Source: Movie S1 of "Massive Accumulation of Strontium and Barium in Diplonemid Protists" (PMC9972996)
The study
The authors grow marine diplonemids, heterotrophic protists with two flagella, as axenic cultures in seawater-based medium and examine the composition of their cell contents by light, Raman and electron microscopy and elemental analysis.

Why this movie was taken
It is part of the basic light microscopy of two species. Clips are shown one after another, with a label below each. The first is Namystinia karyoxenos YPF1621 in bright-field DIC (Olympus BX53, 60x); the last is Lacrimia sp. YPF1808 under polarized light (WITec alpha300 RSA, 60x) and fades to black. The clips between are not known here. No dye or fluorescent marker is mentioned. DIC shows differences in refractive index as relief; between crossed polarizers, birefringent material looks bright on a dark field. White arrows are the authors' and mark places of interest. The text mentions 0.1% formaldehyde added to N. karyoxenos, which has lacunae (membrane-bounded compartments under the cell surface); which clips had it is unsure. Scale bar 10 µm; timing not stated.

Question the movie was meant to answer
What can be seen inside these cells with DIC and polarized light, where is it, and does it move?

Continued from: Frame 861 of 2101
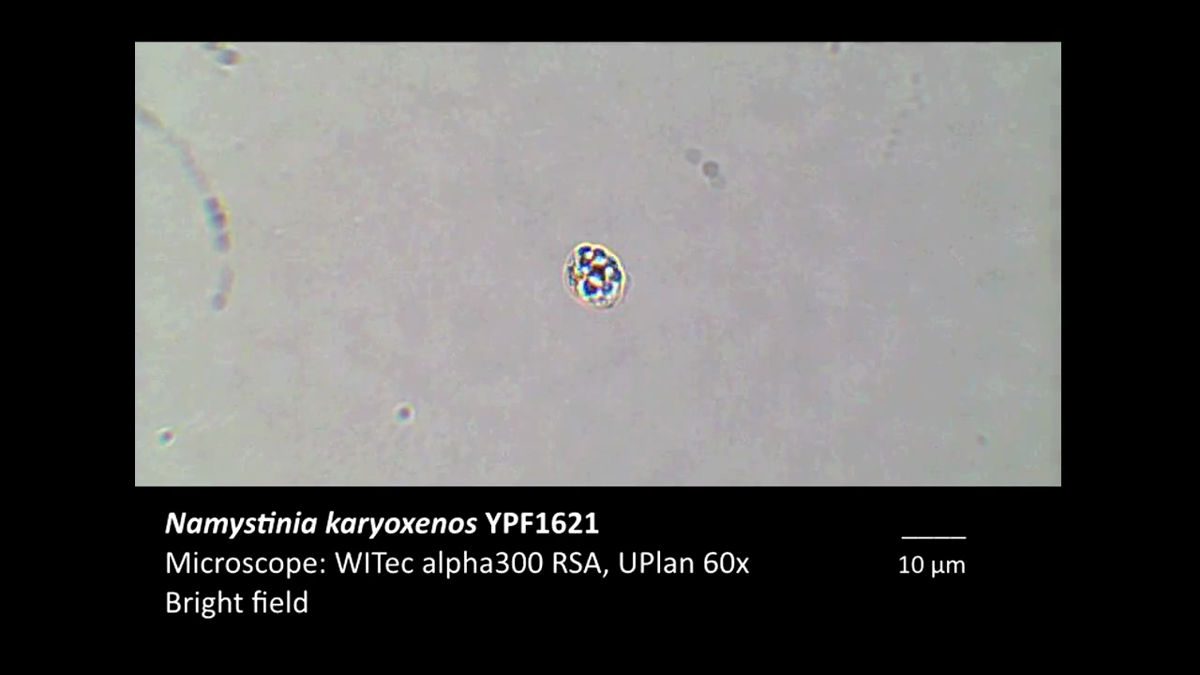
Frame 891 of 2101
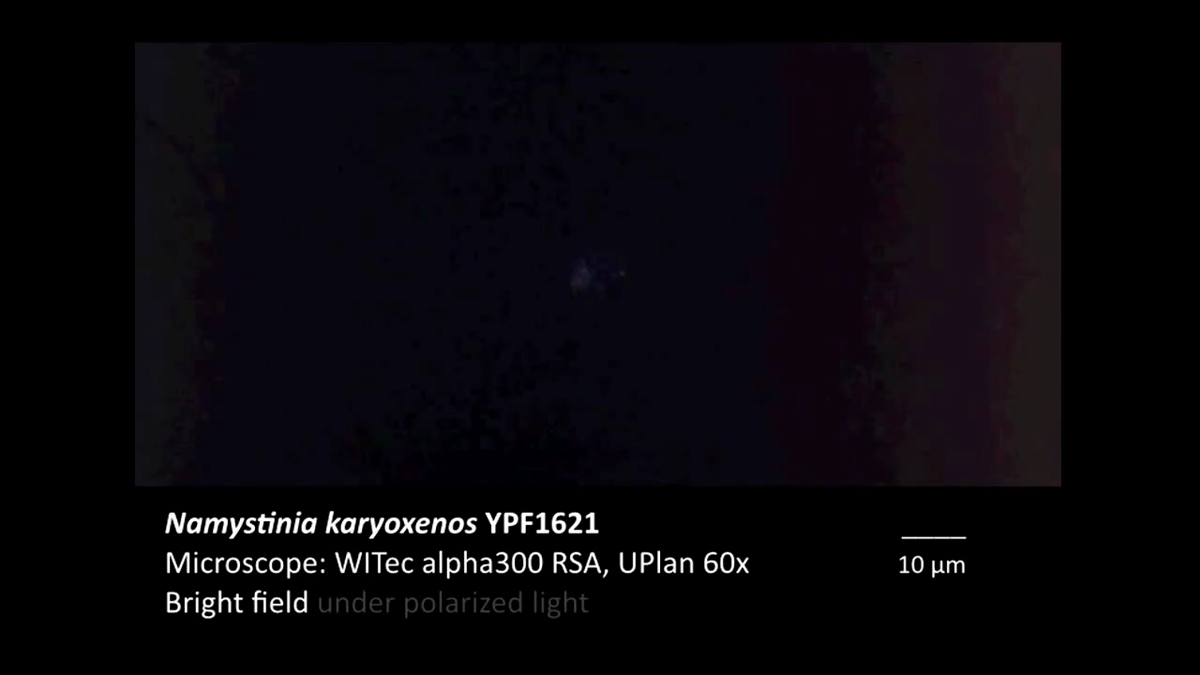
The *Namystinia* cell gives the first hint that its fine flank granules are birefringent. As the illumination switches to polarized light, the background falls close to black, and the cell is briefly seen again as a dark, granular silhouette. At deeper extinction, a faint patch 3–4 µm across appears on the flank where the fine granules jiggled, with weaker specks near the opposite margin. Light from material that rotates or splits polarization, such as crystals, would survive in this way, whereas most isotropic droplets would go dark with the medium.

The large dense bodies mostly darken despite their strong refraction, as lipid droplets or other isotropic reserves would, which also makes simple scattering a weaker explanation for the glow. The signal is still weak and the transition incomplete, so some depolarization at curved surfaces remains possible. The cell stays nearly in place, and the changing brightness during this switch says nothing by itself about whether the particles move.

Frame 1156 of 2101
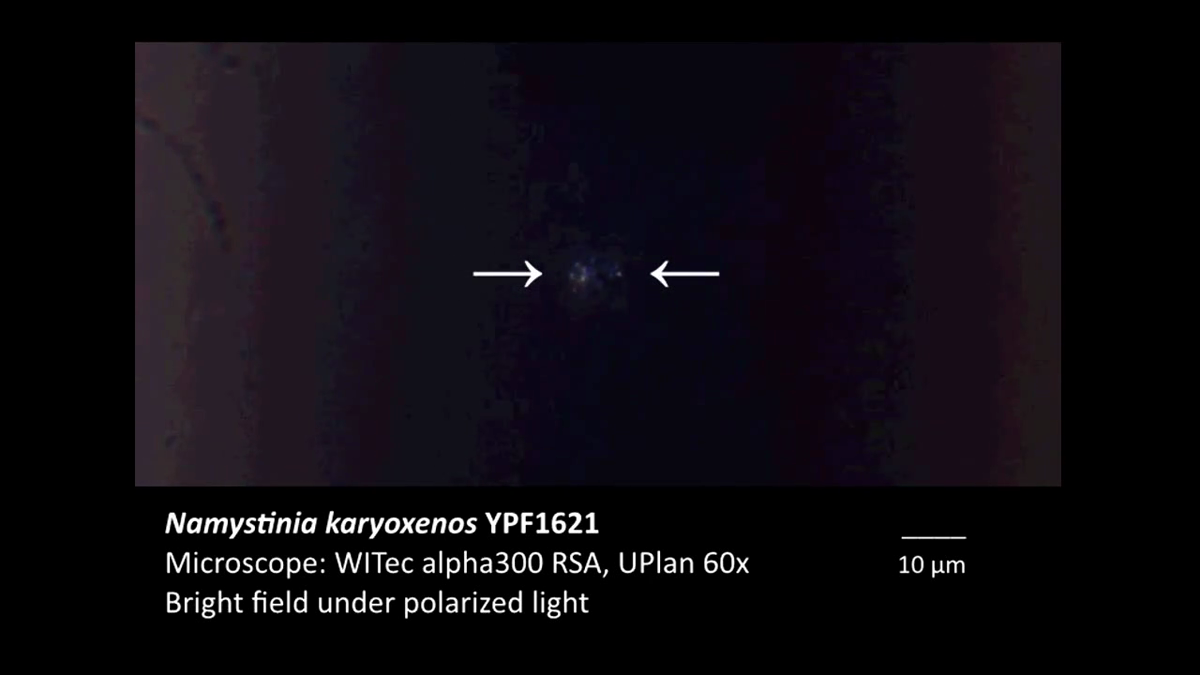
The *Namystinia* cell now shows clearer evidence of birefringent inclusions: with polarization established, discrete points, many under 1 µm, shine between the arrows while the large dense bodies stay mostly dark. They cluster in a patch about 4–5 µm across on the flank that held the jiggling granules, with a few specks on the opposite side. The fine granules, not the dense bodies, are therefore the birefringent material, and strong refraction alone does not produce the signal. Crystals fit best, but polarization alone cannot identify their chemistry.

The points brighten, dim and rearrange while the cell stays put and the background remains nearly steady. Small crystals tumbling by Brownian motion in the fluid of their compartment would twinkle this way as their axes turn, and granules in the same pocket were already seen jiggling in ordinary bright field. Slight focus change is a weak alternative. Compression obscures individual paths. The twinkling stays within the pocket and its small counterparts, consistent with particles confined by a membrane.

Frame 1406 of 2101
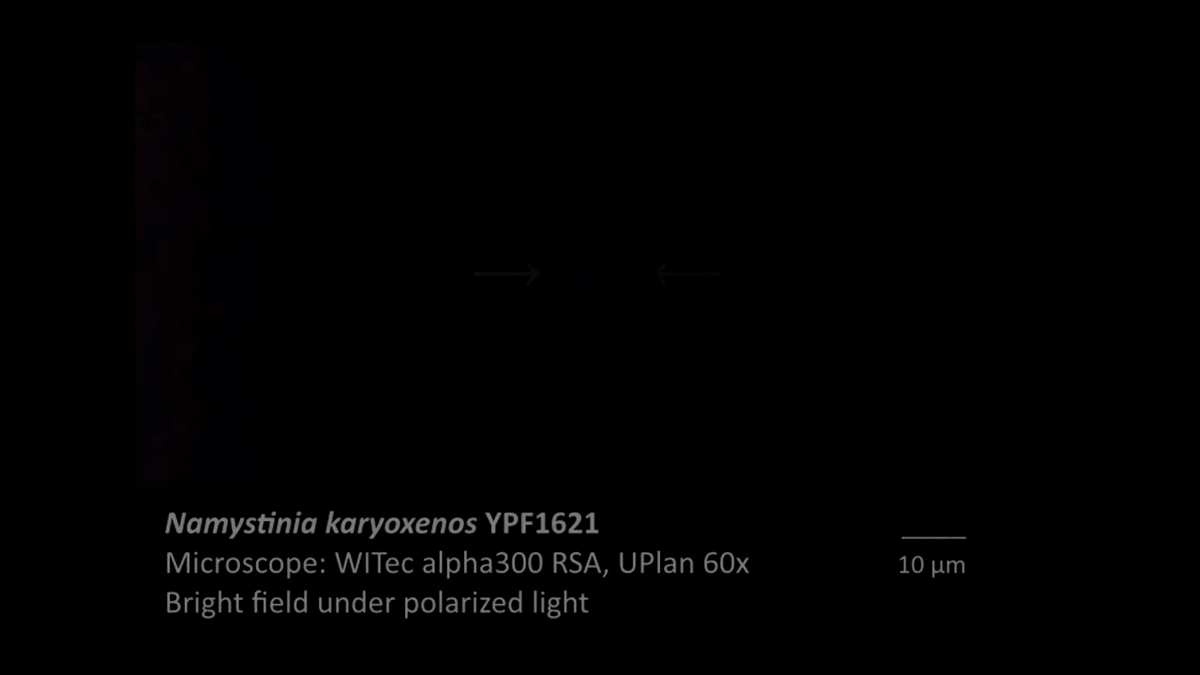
The *Namystinia* cell keeps its birefringent particles in the same small region while their brightness continues to change, so the twinkling was not a one-off refocusing. The points repeatedly form different patterns within the patch, and one becomes much brighter than its neighbours shortly before the clip ends. The cell keeps its place and the background stays steady, which argues against stage drift or a large focus change.

Small crystals turning in the fluid of a peripheral compartment explain this best: each would brighten or dim as its optical axis rotates relative to the polarizers, while a membrane would keep the group together. The same pocket held jiggling fine granules in bright field, which supports tumbling over rolling of the whole cell. Such motion is probably thermal and needs no motor proteins, so it could continue in an immobilised or even dead cell and says little about viability. No single crystal can be followed along a path. The final loss of signal is the clip fading out, not the crystals dissolving.

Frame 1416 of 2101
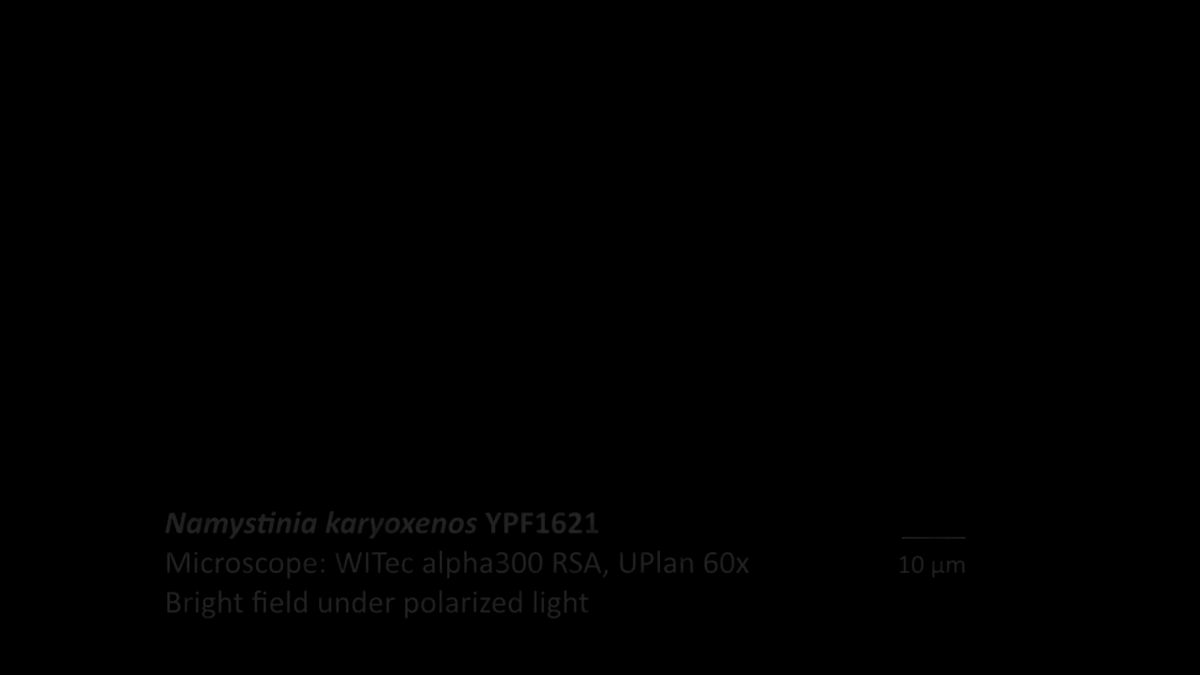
The *Namystinia* cell and its birefringent particles can no longer be seen, and this interval adds nothing about their behaviour. The label fades along with the image, so the darkness comes from the edit and does not mean that the crystals dissolved, left the cell or turned to extinction together.

The evidence for this species therefore rests where the clip left it: birefringent points, probably small crystals, stayed in one region of an otherwise still cell while their brightness kept changing, which fits tumbling inside a fluid-filled compartment. What the crystals are made of, and whether that compartment is a vacuole or a lacuna, remain open. Nor has polarized light yet tested whether the glint at the broad end of the *Lacrimia* cell is also crystalline.

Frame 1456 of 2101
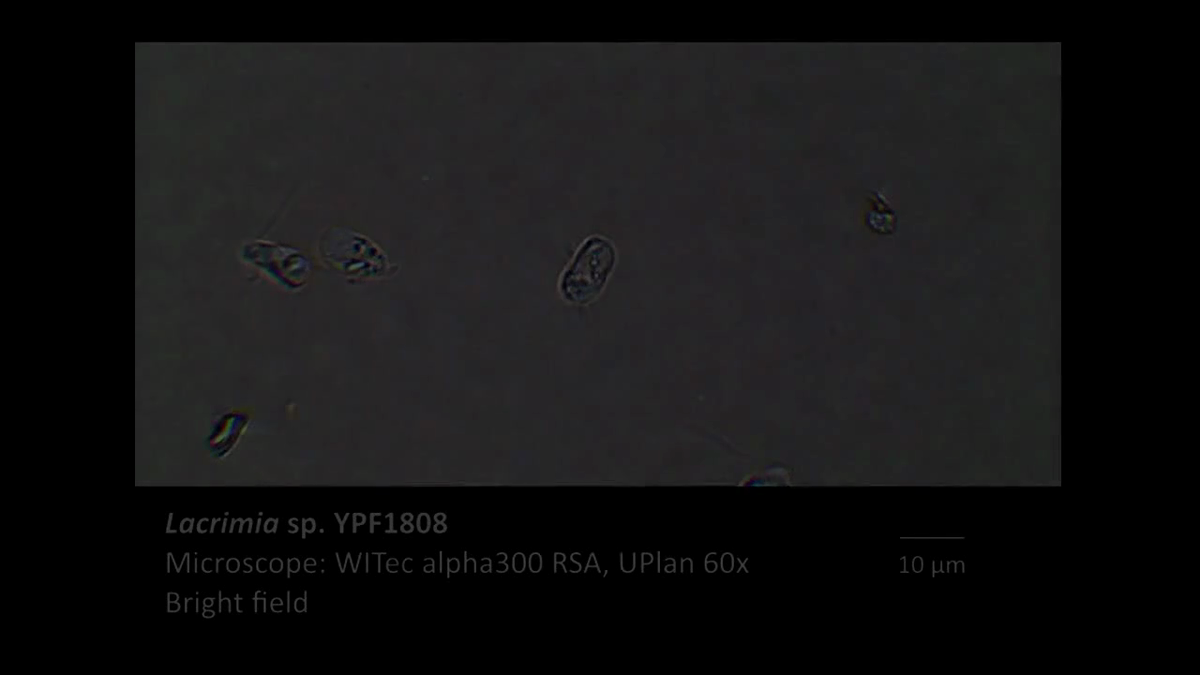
The movie returns to *Lacrimia*, now as a small population in plain bright field, so this is a new preparation and the start of the test that its arrowed glint still lacked. The cells range from a teardrop about 12-13 µm long to a compact form about 5-6 µm across, which could reflect natural size variation, contraction or tilt. A fine filament near the teardrop's narrow end is probably a flagellum, consistent with that end being the front as in the DIC clip.

The teardrop carries a large round body, about 4 µm wide, in its broad end, probably a vacuole or reserve and again on the side away from the flagella. Its neighbour has several strongly refracting inclusions grouped toward one side, and the central oval cell holds an elongated, outlined compartment beside a granular end. Contents therefore look sorted in several cells. Whether any are birefringent or mobile cannot be judged from this dim, fading-in view.

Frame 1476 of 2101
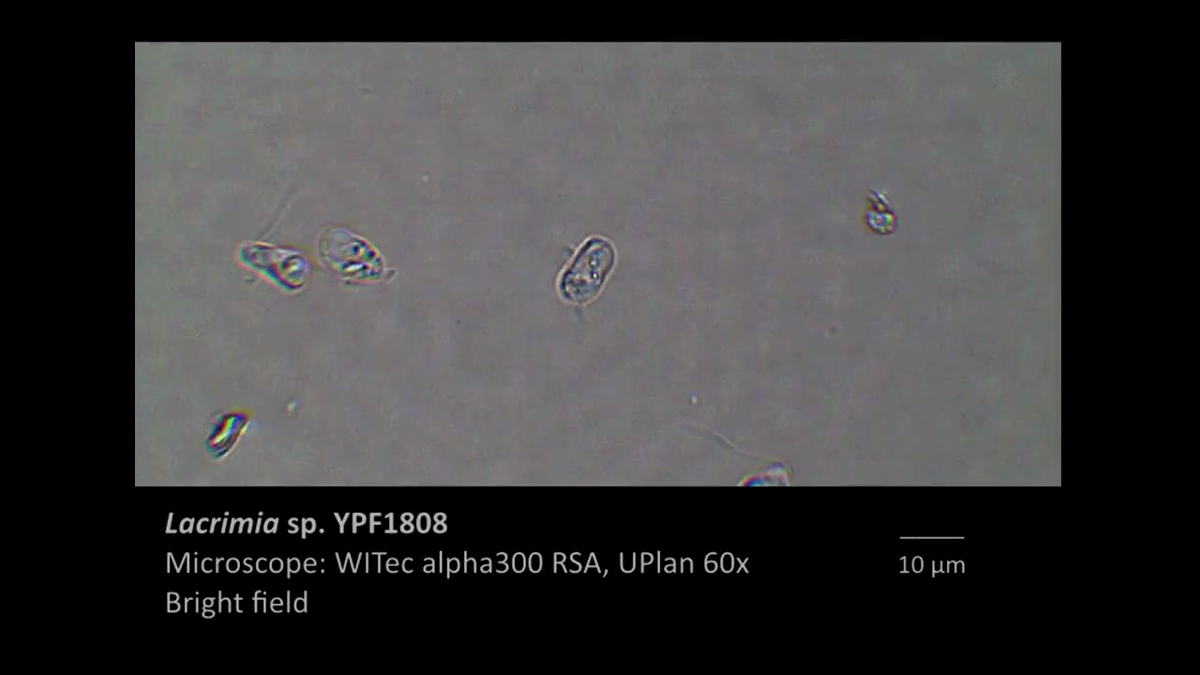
The *Lacrimia* cells keep their positions and shapes over this brief interval, and the brightening is the clip fading in. They may be resting, stuck to the glass or immobilised. Fine filaments, now clearer and probably flagella, keep nearly the same form: one extends about 9-10 µm from near the teardrop's narrow end, and a longer one belongs to the partly visible cell at the edge of the view. The interval is too short to call the flagella inactive.

The clearer view supports the sorting seen earlier. The teardrop's large round body stays in its broad end, while its neighbour keeps dense inclusions together on one side, away from a paler region. The central oval cell holds small refractile bodies in and beside its outlined compartment. No inclusion visibly changes place, so these may be held in position or simply not yet watched for long enough. Bright field shows that they are dense, but polarized light must still test whether any are crystalline.

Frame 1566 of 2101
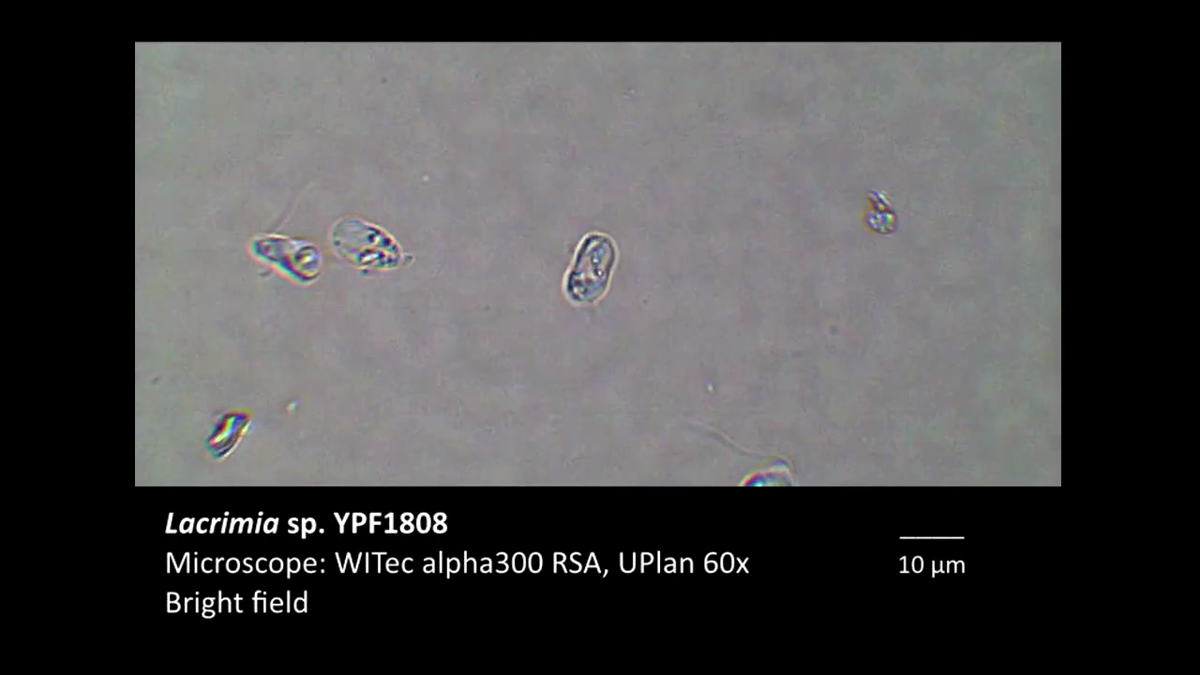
The teardrop *Lacrimia* cell and its neighbour are probably being carried by slow flow in the medium rather than swimming. Both shift gradually by about 2–3 µm in the same direction as a free speck elsewhere, and the teardrop moves broad end first, away from its presumed flagellated front. Its filament travels along with little change in form and no clear beat. The compact cell and the strongly refracting one near the edge stay put, probably attached to the glass, so drift of the whole view is unlikely. Being stuck therefore cannot explain the stillness of the drifting pair, leaving rest, immobilisation or death.

The central oval cell slowly pivots by roughly 10–15° and looks slightly waisted, which could be loose tethering and rolling or a mild shape change. The teardrop's round body stays in its broad end, and the neighbour's dense inclusions stay grouped on one side, so their displacement is that of the cells. Independent motion within the cells is not evident.

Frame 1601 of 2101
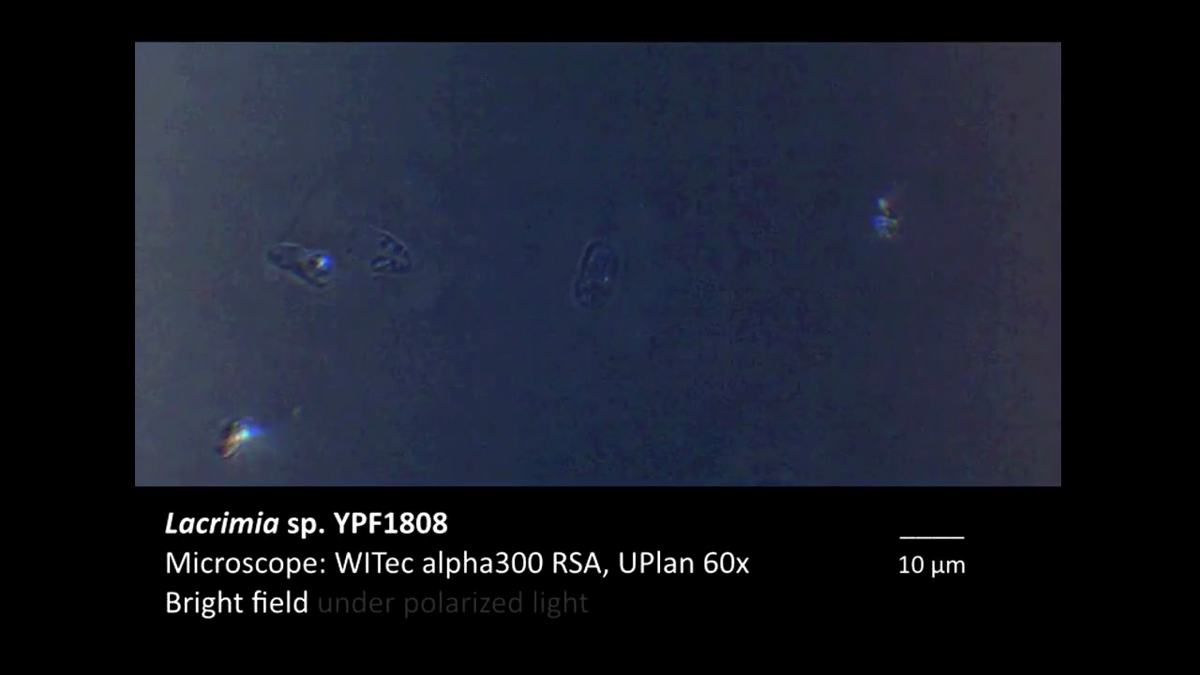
The teardrop *Lacrimia* cell probably holds a birefringent crystal at the rear-facing side of the large round body in its broad end. As the polarizers approach extinction, a spot about 1–2 µm across lights up there while the rest of the cell fades to a faint outline, and it stays bright as the background lightens and darkens again. The crystal may lie inside this body, if it is the posterior vacuole, or just behind it. It makes a crystalline origin more likely for the broad-end glint seen in DIC; vacuoles of this strain are known to carry needle-like crystals that polarize light strongly (PMC10653844).

The neighbour's dense inclusions stay dark, so strong refraction alone does not produce the signal. They sit in its narrow end, where this strain keeps lipid droplets (PMC10653844), and are probably isotropic reserves, though crystals turned to extinction remain possible. The central oval cell shows at most a tiny speck, whereas the compact cell shines in several places. The strongly refracting object near the edge flares beyond its outline and could be debris rather than the cell I assumed. The teardrop still drifts slightly; its spot travels with it, and independent crystal movement is not yet evident.

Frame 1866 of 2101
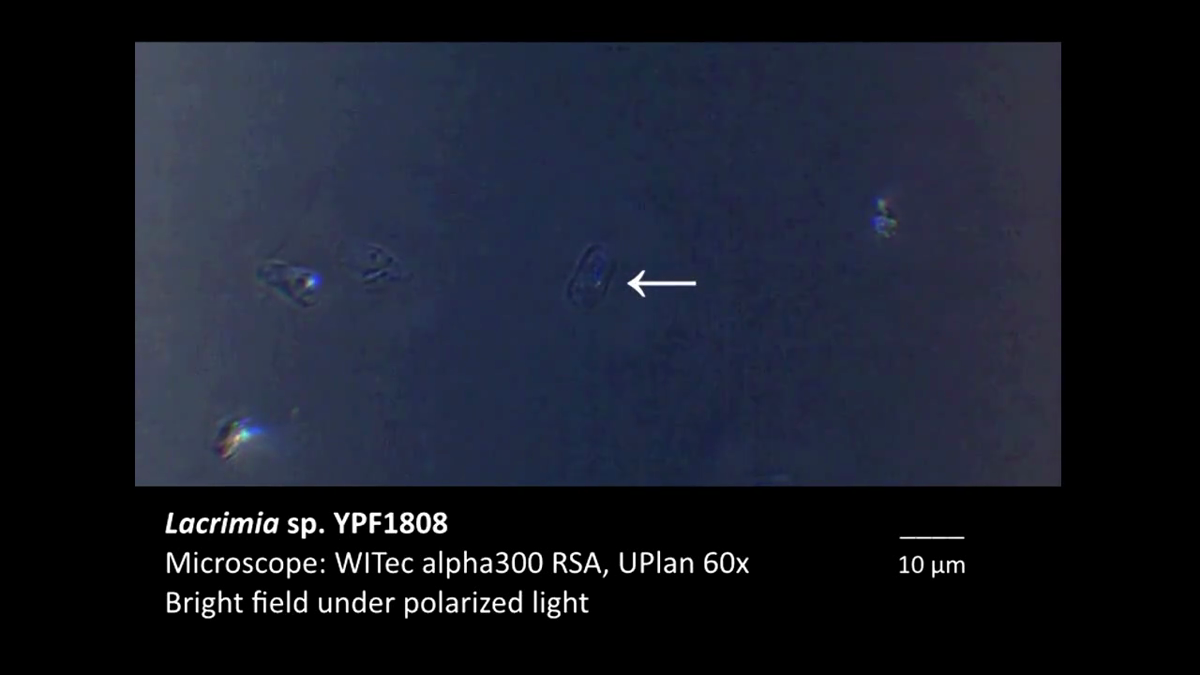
The central oval *Lacrimia* cell probably contains a tiny birefringent crystal that is free to turn. The arrowed speck, well under 1 µm, swings several times between barely visible and about five times brighter, while the bright objects fixed elsewhere vary by only a few per cent. The cell leans over slowly, by perhaps 10–15°, so its own rotation poorly explains several reversals in brightness. Thermal tumbling in vacuole fluid fits better, although small changes in depth or rolling could contribute. The speck stays near one side of the outlined compartment, so it twinkles without clearly travelling.

The teardrop's larger crystal stays bright in its broad end, within roughly a tenth of its usual level, more like a body that is held or turns too slowly to extinguish. That cell drifts first sideways, then partly toward its narrow end, ending about 3–4 µm away; its neighbour follows nearly the same path. This shared path fits changing flow better than swimming. The neighbour's inclusions stay dark, as isotropic reserves would, but because the cell shifts more than it turns, crystals lying at extinction are not excluded.

